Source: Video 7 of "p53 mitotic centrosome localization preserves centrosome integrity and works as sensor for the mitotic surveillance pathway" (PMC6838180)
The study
The authors ask what the tumour suppressor p53 does at centrosomes during mitosis in human cells. They interfere with its centrosomal localization in several ways, in nontransformed and in tumour cells, and examine centrosomes and the fate of dividing cells.

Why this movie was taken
It belongs to a time-lapse set following individual cells through mitosis. The cells here are U2OS, a human tumour line, transfected to express a small peptide (amino acids 253–282 of HSPA9) that binds p53 and prevents its localization to centrosomes without affecting its transactivation function or stability. Companion movies show control and p53-depleted U2OS cells, and nontransformed human fibroblasts. Imaging is transmitted light with a 40X objective (DIC in the methods, phase contrast in the legend), in greyscale and a single panel; there is no fluorescent marker, so p53 and centrosomes are not visible. Images were taken every 6 min; the printed clock runs from 0 to 84 min. Scale bar 10 µm.

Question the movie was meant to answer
How does a U2OS cell expressing this peptide behave when it enters mitosis, and what becomes of it?

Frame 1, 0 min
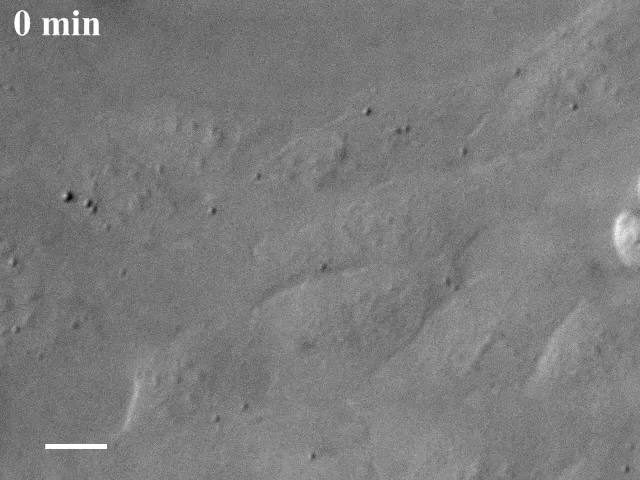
The system is a sheet of U2OS osteosarcoma cells, which carry wild-type p53, as they approach division. Normally a cell entering mitosis loosens its adhesions, stiffens its actomyosin cortex and rounds up, while its two centrosomes separate and organise a bipolar spindle. The spindle checkpoint delays anaphase until the kinetochores are properly attached, and cleavage follows. A fraction of p53 sits at mitotic centrosomes. The HSPA9 peptide keeps it away but leaves transactivation intact, so the experiment asks whether that local pool matters for spindle poles and for the daughters' fate. If it does, the cell might stall, divide abnormally or die, though tumour cells may tolerate the loss. Centrosomes and p53 are unlabelled, so cell shape has to stand in for them.

At this point the cells in the middle of the field are still spread and attached. They are so thin that they give little optical contrast, with long, gently curved margins where neighbours meet or overlap and only scattered granules, probably vesicles or lipid droplets. None of them has rounded, and no condensed chromosomes or metaphase plate can be seen, which fits interphase, although early prophase could be missed at this contrast. The bright, compact body at the field's edge could be a rounded mitotic or detached cell; it is too cut off to tell.

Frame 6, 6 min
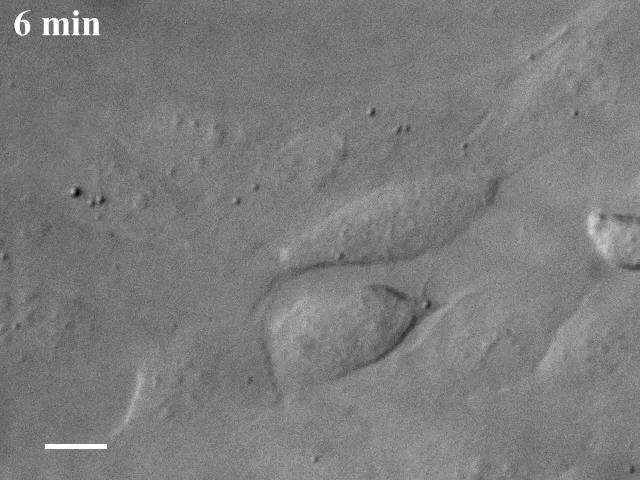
Two neighbouring cells in the middle of the sheet have begun to pull in and thicken, most likely the rounding that accompanies mitotic entry. The lower cell is further along: it has drawn up into a teardrop about 25 µm long with a sharp, steep edge, still tethered at tapered corners that look like remaining adhesions or retraction fibres. The upper cell has thickened but is still elongated, about 35 µm. In other cells, CDK1 drives this by dismantling focal adhesions while Ect2 and RhoA activate cortical myosin II. Other cells around them stay flat, so a focus shift alone is unlikely. Near-synchronous entry in adjacent cells could mean they are sisters, but that is a guess.

I cannot resolve condensed chromosomes or a metaphase plate, so prophase or prometaphase is inferred from shape, and a stress contraction is not excluded. The body at the field's edge now shows more of itself, with an angular outline, but its state is still unclear.

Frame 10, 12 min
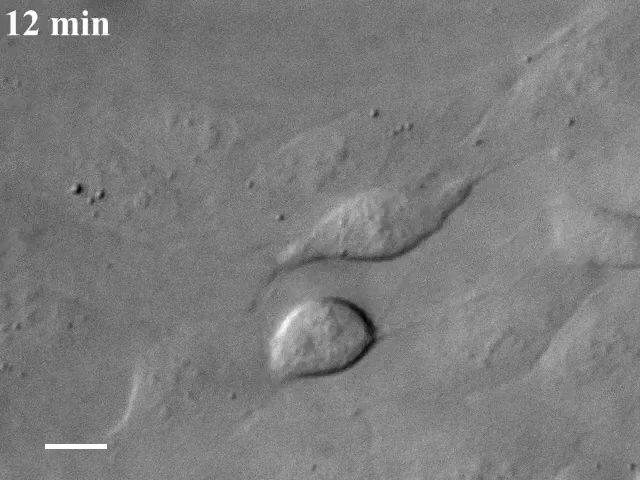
The lower cell has nearly completed mitotic rounding, so displacing p53 from the centrosomes has not stopped this cell from making that shape change. In 6 min it has shortened from about 25 to 17 µm and become an oval with a steep, smooth margin, keeping a pointed tip with faint strands that are probably retraction fibres. In other cells this speed comes from adhesion disassembly, myosin tension in the cortex and osmotic pressure pushing outward, which makes room for the spindle. The interior is coarse and mottled, with no clear nuclear outline or metaphase plate; prometaphase is likely, but spindle polarity cannot be judged.

The upper cell lags: its middle has thickened while its ends have narrowed into anchored tails. That suits early rounding, though a migrating or contracting cell could look similar.

The body at the field's edge has flattened and lost relief, so it was probably an attached cell respreading, perhaps after division, rather than a detached one.

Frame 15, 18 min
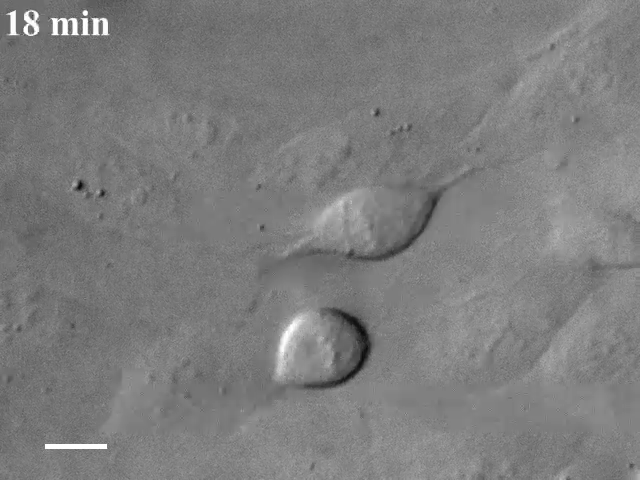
The upper cell now shows a convincing rounding response. Both ends have drawn toward its centre, gathering the body from roughly 30 µm to about 20 µm, while the arm that was still broad at 12 min has collapsed to a thin thread. Retraction from both ends argues against simple migration and strengthens the case for mitotic entry. The thread is probably a retraction fibre left on the substrate, which in other cells can guide later respreading and spindle orientation.

The lower cell, several minutes ahead, has withdrawn its pointed tip and become a nearly round body about 15 by 13 µm, with one corner still anchored. Even cortical tension would produce this shape. A coarse ridge now crosses its interior beside smoother cytoplasm and may be chromosomes gathering toward a plate, but video compression blurs fine texture, so prometaphase remains an inference. Neither cell has begun to elongate or furrow, so it is too early to judge whether losing centrosomal p53 disturbs spindle polarity.

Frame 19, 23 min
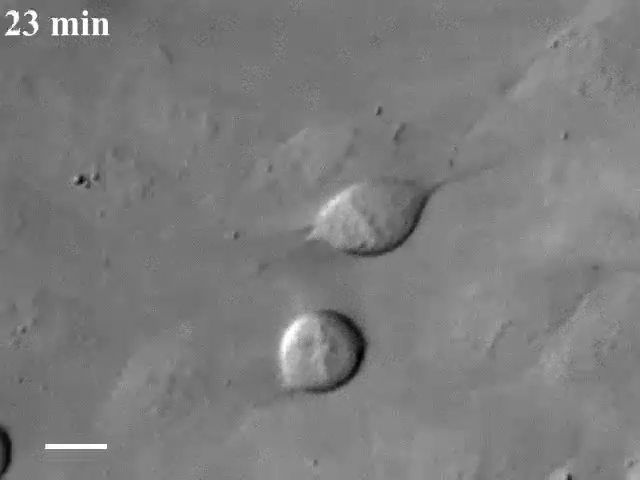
The lower cell has finished rounding, and its chromosomes are probably congressing on a spindle. Its anchored corner has softened, leaving a nearly circular body about 14 µm across, as expected when cortical tension balances internal pressure. The coarse ridge is now straighter and closer to the middle, running almost across the cell. That would suit chromosomes gathering into a plate seen edge-on, about 17 min after rounding was first seen. If so, the spindle is at least partly organised without centrosomal p53, but the poles are invisible and a folded surface is not excluded.

The upper cell is still detaching. Its remaining tapered arm has retracted to a short point with faint strands, probably retraction fibres, and its body is now about 18 µm long, though still tethered at the opposite end. An oblique ridge crosses it too; since DIC shading changes sign near there, I would not call it a plate.

Neither cell has elongated or furrowed, so there is no sign of anaphase. A rounded body entering at the field's edge is too cut off to identify.

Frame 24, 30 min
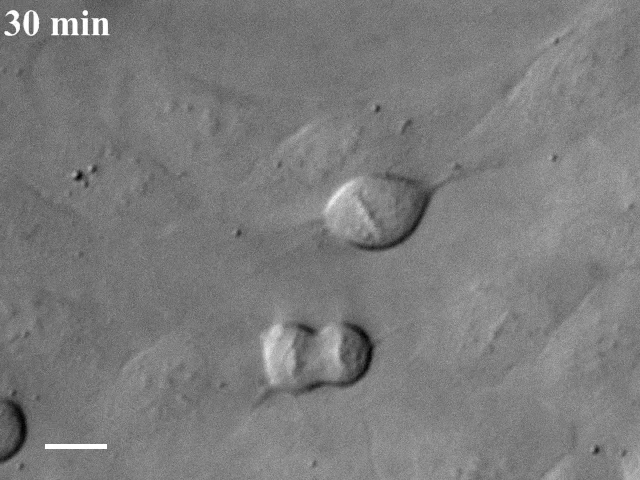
The lower cell has passed anaphase onset and is dividing in two. Within one sampling interval its round body has lengthened to about 18 µm and pinched into two similar lobes, with a waist of about 9 µm that is cut deeper on one side. The furrow crosses where the central ridge lay, and the lobes have moved apart perpendicular to it. That strongly supports the ridge having been a metaphase plate; the ridge now in each lobe is probably a segregating chromosome mass. In other cells, APC/C releases the sisters and the central spindle directs RhoA and myosin II to the equator. A single furrow implies a functionally bipolar spindle without centrosomal p53, and anaphase within about 24 min of rounding argues against a long checkpoint arrest. Clustered extra centrosomes or lagging chromosomes would be missed.

The upper cell has released one end and shortened to about 17 µm. Its oblique ridge is sharper and straighter, so I now favour a metaphase plate over a shading effect.

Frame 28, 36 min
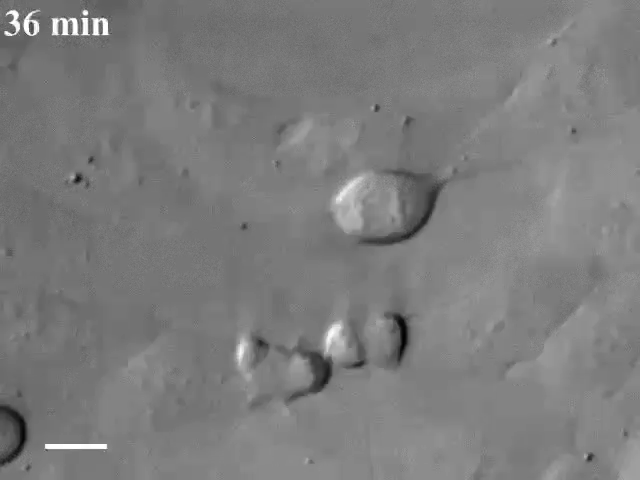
The upper cell has now entered anaphase. Its single oblique ridge has been replaced by two roughly parallel ridges about 6 µm apart, while its outline stays about 18 µm long, unfurrowed and tethered at one end. This confirms the ridge was a metaphase plate, whose sister chromatids the spindle is now pulling apart. Two sets moving in opposite directions suggest that a second cell has formed a functionally bipolar spindle, assuming it also expresses the peptide. It satisfied the checkpoint about 24–30 min after thickening was first seen.

The lower cell's furrow has ingressed almost completely, so two daughters now meet at a narrow junction and together span about 28 µm. In other cells, an actomyosin ring does this and leaves a midbody bridge, so abscission cannot be assumed. Both daughters look irregular, each with two raised regions: probably cortical blebs or uneven respreading, though compression blurs the boundaries. Fragmentation or extra furrows cannot yet be excluded, and their next shape changes should help decide.

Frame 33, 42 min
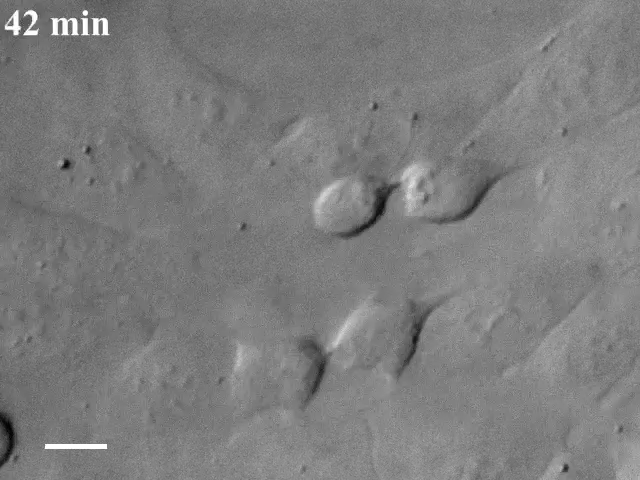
The upper cell has completed furrowing within one sampling interval, between the two chromosome sets seen at 36 min. Its daughters now span about 30 µm and are joined by only a thin strand, probably the intercellular bridge; abscission cannot be judged. One daughter is smooth and compact. The other, still anchored by its tail, carries a cluster of small bulges beside the cleavage site, probably cortical blebs. In other cells, such blebs vent pressure as the ring contracts, and they are common in cytokinesis, so they need not mean apoptosis.

The lower pair is respreading. Each daughter has lost its two separate raised regions and become one broad, lower body about 15 µm across, one with a pointed new extension. The lobes were therefore most likely transient blebs or uneven spreading, which weakens the case for extra furrows or fragmentation raised at 36 min. Two cells have now each given two daughters without centrosomal p53, assuming both express the peptide, though chromosome segregation errors would be invisible here.

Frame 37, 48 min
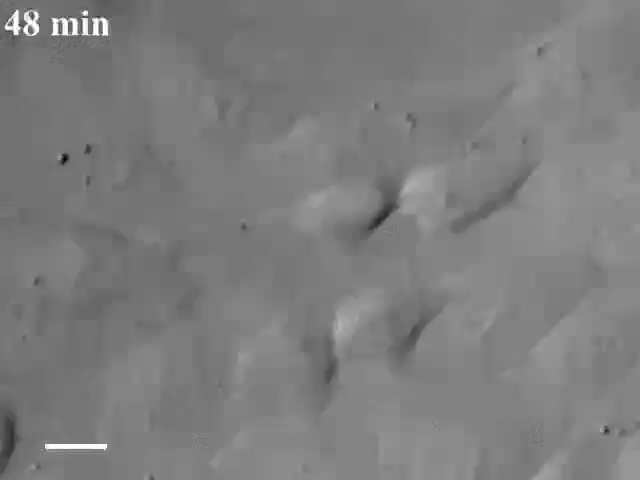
Both daughters of the upper cell have begun mitotic exit spreading, so the second division is following the first into re-adhesion. The compact daughter has lengthened from about 12 to 17 µm, reaching outward and also toward its sister, so the gap spanned by the thin bridge has nearly closed. The anchored daughter has extended along its old tail, suggesting that the retained attachment guides its spreading, as retraction fibres do in other cultured cells (PMC7614879). In other cells, falling CDK1 activity lets focal adhesions reassemble and cortical tension relax, while Rac-driven protrusion flattens the daughters. Its cluster of bulges has smoothed away within one sampling interval, as expected of transient cleavage blebs rather than apoptosis.

The lower daughters remain side by side as two lower mounds, flattening further. Neither pair fuses back together or fragments, so there is no sign yet of failed cytokinesis or death. Abscission remains unresolved.

Two cells at the field's edge are also changing. The rounded body first seen at 23 min is losing its steep relief, so it was probably an attached cell that is now respreading, though whether it divided cannot be seen. Another, previously flat cell has begun to thicken and sharpen its margins, perhaps the start of a contraction.

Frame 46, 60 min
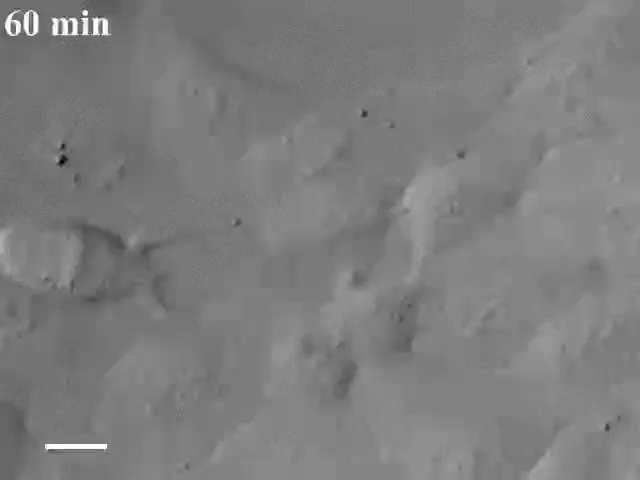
The four daughters continue to flatten without centrosomal p53, but not all equally. One upper sister has nearly merged into the sheet and the steep shadow between the pair has faded since 54 min, while the sister that had kept its tail and both lower daughters are still low mounds. This is what uneven loss of cortical tension and rebuilding of adhesions would give, so mitotic exit is well advanced rather than finished. The tailed daughter also puts out a narrow process about 10 µm long toward the lower pair, perhaps a protrusion or an edge left behind as it spreads. The lower daughters have irregular margins, and one shows small granules, probably vesicles. None shows sustained blebbing, shrinkage or fragmentation, so early death is not apparent. Re-formed nuclei and abscission cannot be resolved.

The third cell, beside the field's edge, has meanwhile kept contracting. Its weak thickening of 48 min grew by 54 min; now its body is thick and steep-sided, about 12 µm across, with a tapered end and branching threads, probably retraction fibres. This resembles the earlier mitotic rounding, though stress or migratory contraction remains possible, and its peptide expression is unknown. The rounded body at the other edge position, which had been flattening at 48 min, is now flat.

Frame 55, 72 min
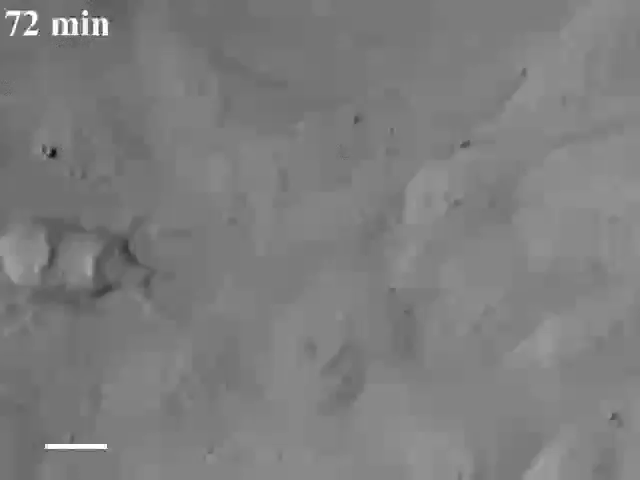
The third cell has finished rounding and then entered anaphase, which shows that its contraction was mitotic. By 66 min its far end has drawn in from the field's edge, leaving a steep-sided teardrop about 20 µm long and 13 µm wide, anchored through a taper with long, branching retraction fibres. A step in its relief crosses the middle, where a metaphase plate would lie, but it is too blunt to call. At 72 min two ridges about 7–8 µm apart lie on either side of that position, inside an outline that is still continuous, and one end of the cell has pushed back out of view. Two masses moving apart along the long axis before any furrow are what separating sister chromatids would give, as in the upper cell at 36 min. Blebbing would deform the margin instead. The cell reaches this stage about 24 min after its first thickening at 48 min, close to the pace of the first two cells, so there is again no sign of a long checkpoint arrest.

The four daughters stay attached, with no sustained blebbing or fragmentation. The lower sisters are still two distinct low mounds, so their furrow has not visibly regressed. The upper daughter's narrow process has thinned to a curved strand and then shortened to a faint remnant, more like a retracting process than a lamellipodium.

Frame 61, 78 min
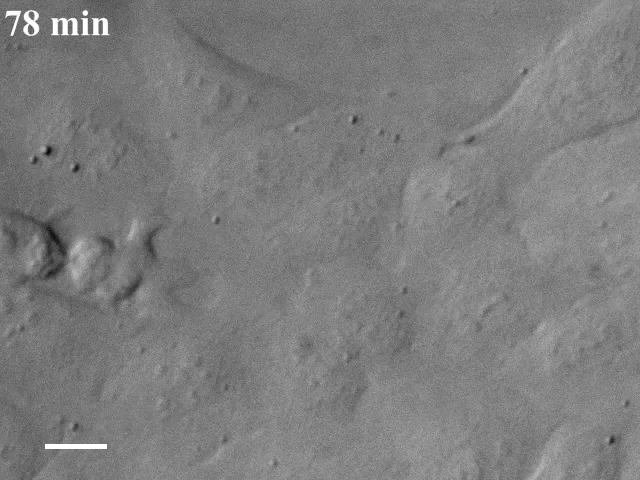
The third cell has cleaved. A deep furrow has cut through the body within one sampling interval, and two raised daughters now meet at a narrow junction, with one partly outside the field. The furrow formed in the space between the two ridges seen at 72 min, as expected if they were segregated chromatid sets and the central spindle between them positioned the contractile ring. In other cells, Ect2 recruited to that midzone activates RhoA at the equator (PMC3763371), so a single furrow in the right place points to a functionally bipolar spindle here too.

The visible daughter, about 14 µm long, is uneven, with a rounded lobe beside the cleavage site and a tethered outer part, probably cleavage blebbing around old adhesions. Abscission cannot be judged. If this cell expresses the peptide, it is the third to complete an apparently bipolar division without centrosomal p53.

The four earlier daughters remain attached and low, with no sign of fragmentation, although their outlines are now so faint that the border between the lower sisters is hard to follow.

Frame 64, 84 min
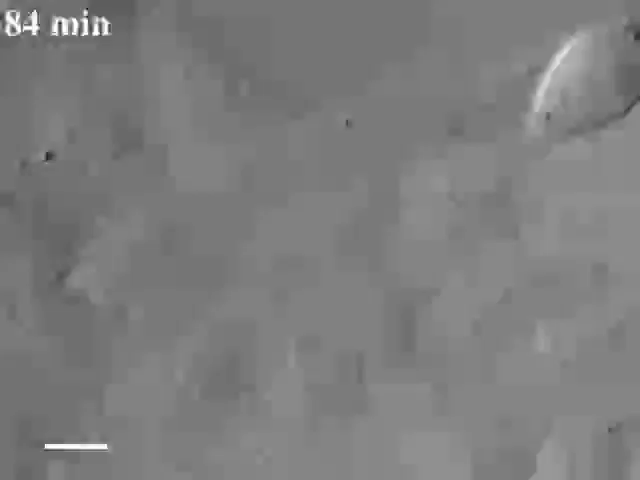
A fourth cell, a neighbour of the upper daughters, has probably begun mitotic rounding. At 78 min it was flat, with a long tapered arm. That arm has now drawn back by about 15 µm, and the margins have closed in to a thick, steep-sided body, partly outside the field. The change matches early rounding in the other three cells, but no chromosomes are resolved and the recording ends here, so contraction for another reason is possible.

The third cell's daughters have lost most of their steep relief, leaving a faint mound. Compression has erased fine detail, but the fourth cell's edges survive it, so some flattening at mitotic exit is likely.

Three cells have therefore each produced two daughters, with no visible stall or multipolar cleavage. If they express the peptide, these U2OS cells can divide without centrosomal p53. The first daughters, followed for about 50 min, show no obvious death, but later fate and centrosome defects remain untested here.

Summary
A U2OS cell entering mitosis drops its adhesions and rounds under cortical tension; its spindle then aligns and separates the chromosomes, and an actomyosin ring cleaves it before the daughters re-adhere. At 0 min the cells were flat. By 6 min two neighbours were contracting, and the lower was nearly round at 18 min. It formed a probable metaphase plate at 23 min, was already furrowing at 30 min and had almost completed ingression at 36 min. Its daughters were respreading by 42 min. The upper cell lagged: two chromosome sets separated at 36 min, its furrow was complete by 42 min, and its daughters spread from 48 min. All four daughters were attached and flattening at 60 min, and the lower pair still formed two low mounds at 66–72 min. A third cell began to thicken at 48 min, was rounded by 66 min, was in probable anaphase at 72 min and cleaved at 78 min. A fourth was probably rounding at 84 min.

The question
Partly answered. If they express the peptide, U2OS cells deprived of centrosomal p53 enter mitosis, show no long arrest, divide once through an apparently bipolar cleavage and give two daughters that re-adhere. The best evidence is rounding at 18 min, the lower cell's cleavage at 30 min, two separating chromosome sets at 36 min, separate daughters at 42 min and spreading from 48 to 60 min. The pace matches the companion control U2OS cell, which split about 30 min after obvious contraction and whose daughters then respread. It differs from the p53-depleted U2OS companion, which furrowed at about 59 min but stayed rounded and merged back into one cell by about 102 min, some 40 min later. Here the lower sisters respread within about 12 min of furrowing and were still two mounds about 40 min after it. This favours tolerance over division failure or prompt death. Peptide expression and p53 displacement are not visible here, nor are centrosome integrity and segregation accuracy. Daughters are followed for only about 50 min, so later arrest or death is untested, and single example cells cannot give frequencies.

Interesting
1. Three neighbouring cells divided and a fourth probably rounded within 84 min, and two further rounded bodies at the field's edges flattened, one by 12–18 min and one between 42 and 60 min. They could be relatives sharing cycle timing, a partly synchronised culture or a chosen field. The clustering is clear, its cause a guess; lineage tracking over a full cycle and mitotic index counts would test it.

2. The upper cell's chromosomes turned as they separated: its plate was tilted about 38° at 23 min and 31° at 30 min, but the two sets at 36 min lay within about 6° of square to the line of division. The spindle may have swung toward the cell's long, tethered axis. In other cells, retraction fibres and cortical patterning orient spindles along the interphase axis (PMC7521479). Confidence is moderate, since shading can bias angles; tubulin imaging, with the fibres cut by laser, would test it and show whether centrosomal p53 matters for alignment.

3. Cleaving daughters became lobed, each lower daughter at 36 min, one upper daughter at 42 min and the third cell's visible daughter at 78 min; the first three had smoothed by the next sample. Pressure-relieving blebs are likely, with moderate confidence; uneven adhesion is an alternative, and compression limits the detail. Imaging actin and myosin II in cells with and without the peptide, plus centrosome and DNA markers, would separate blebbing from hidden spindle defects.

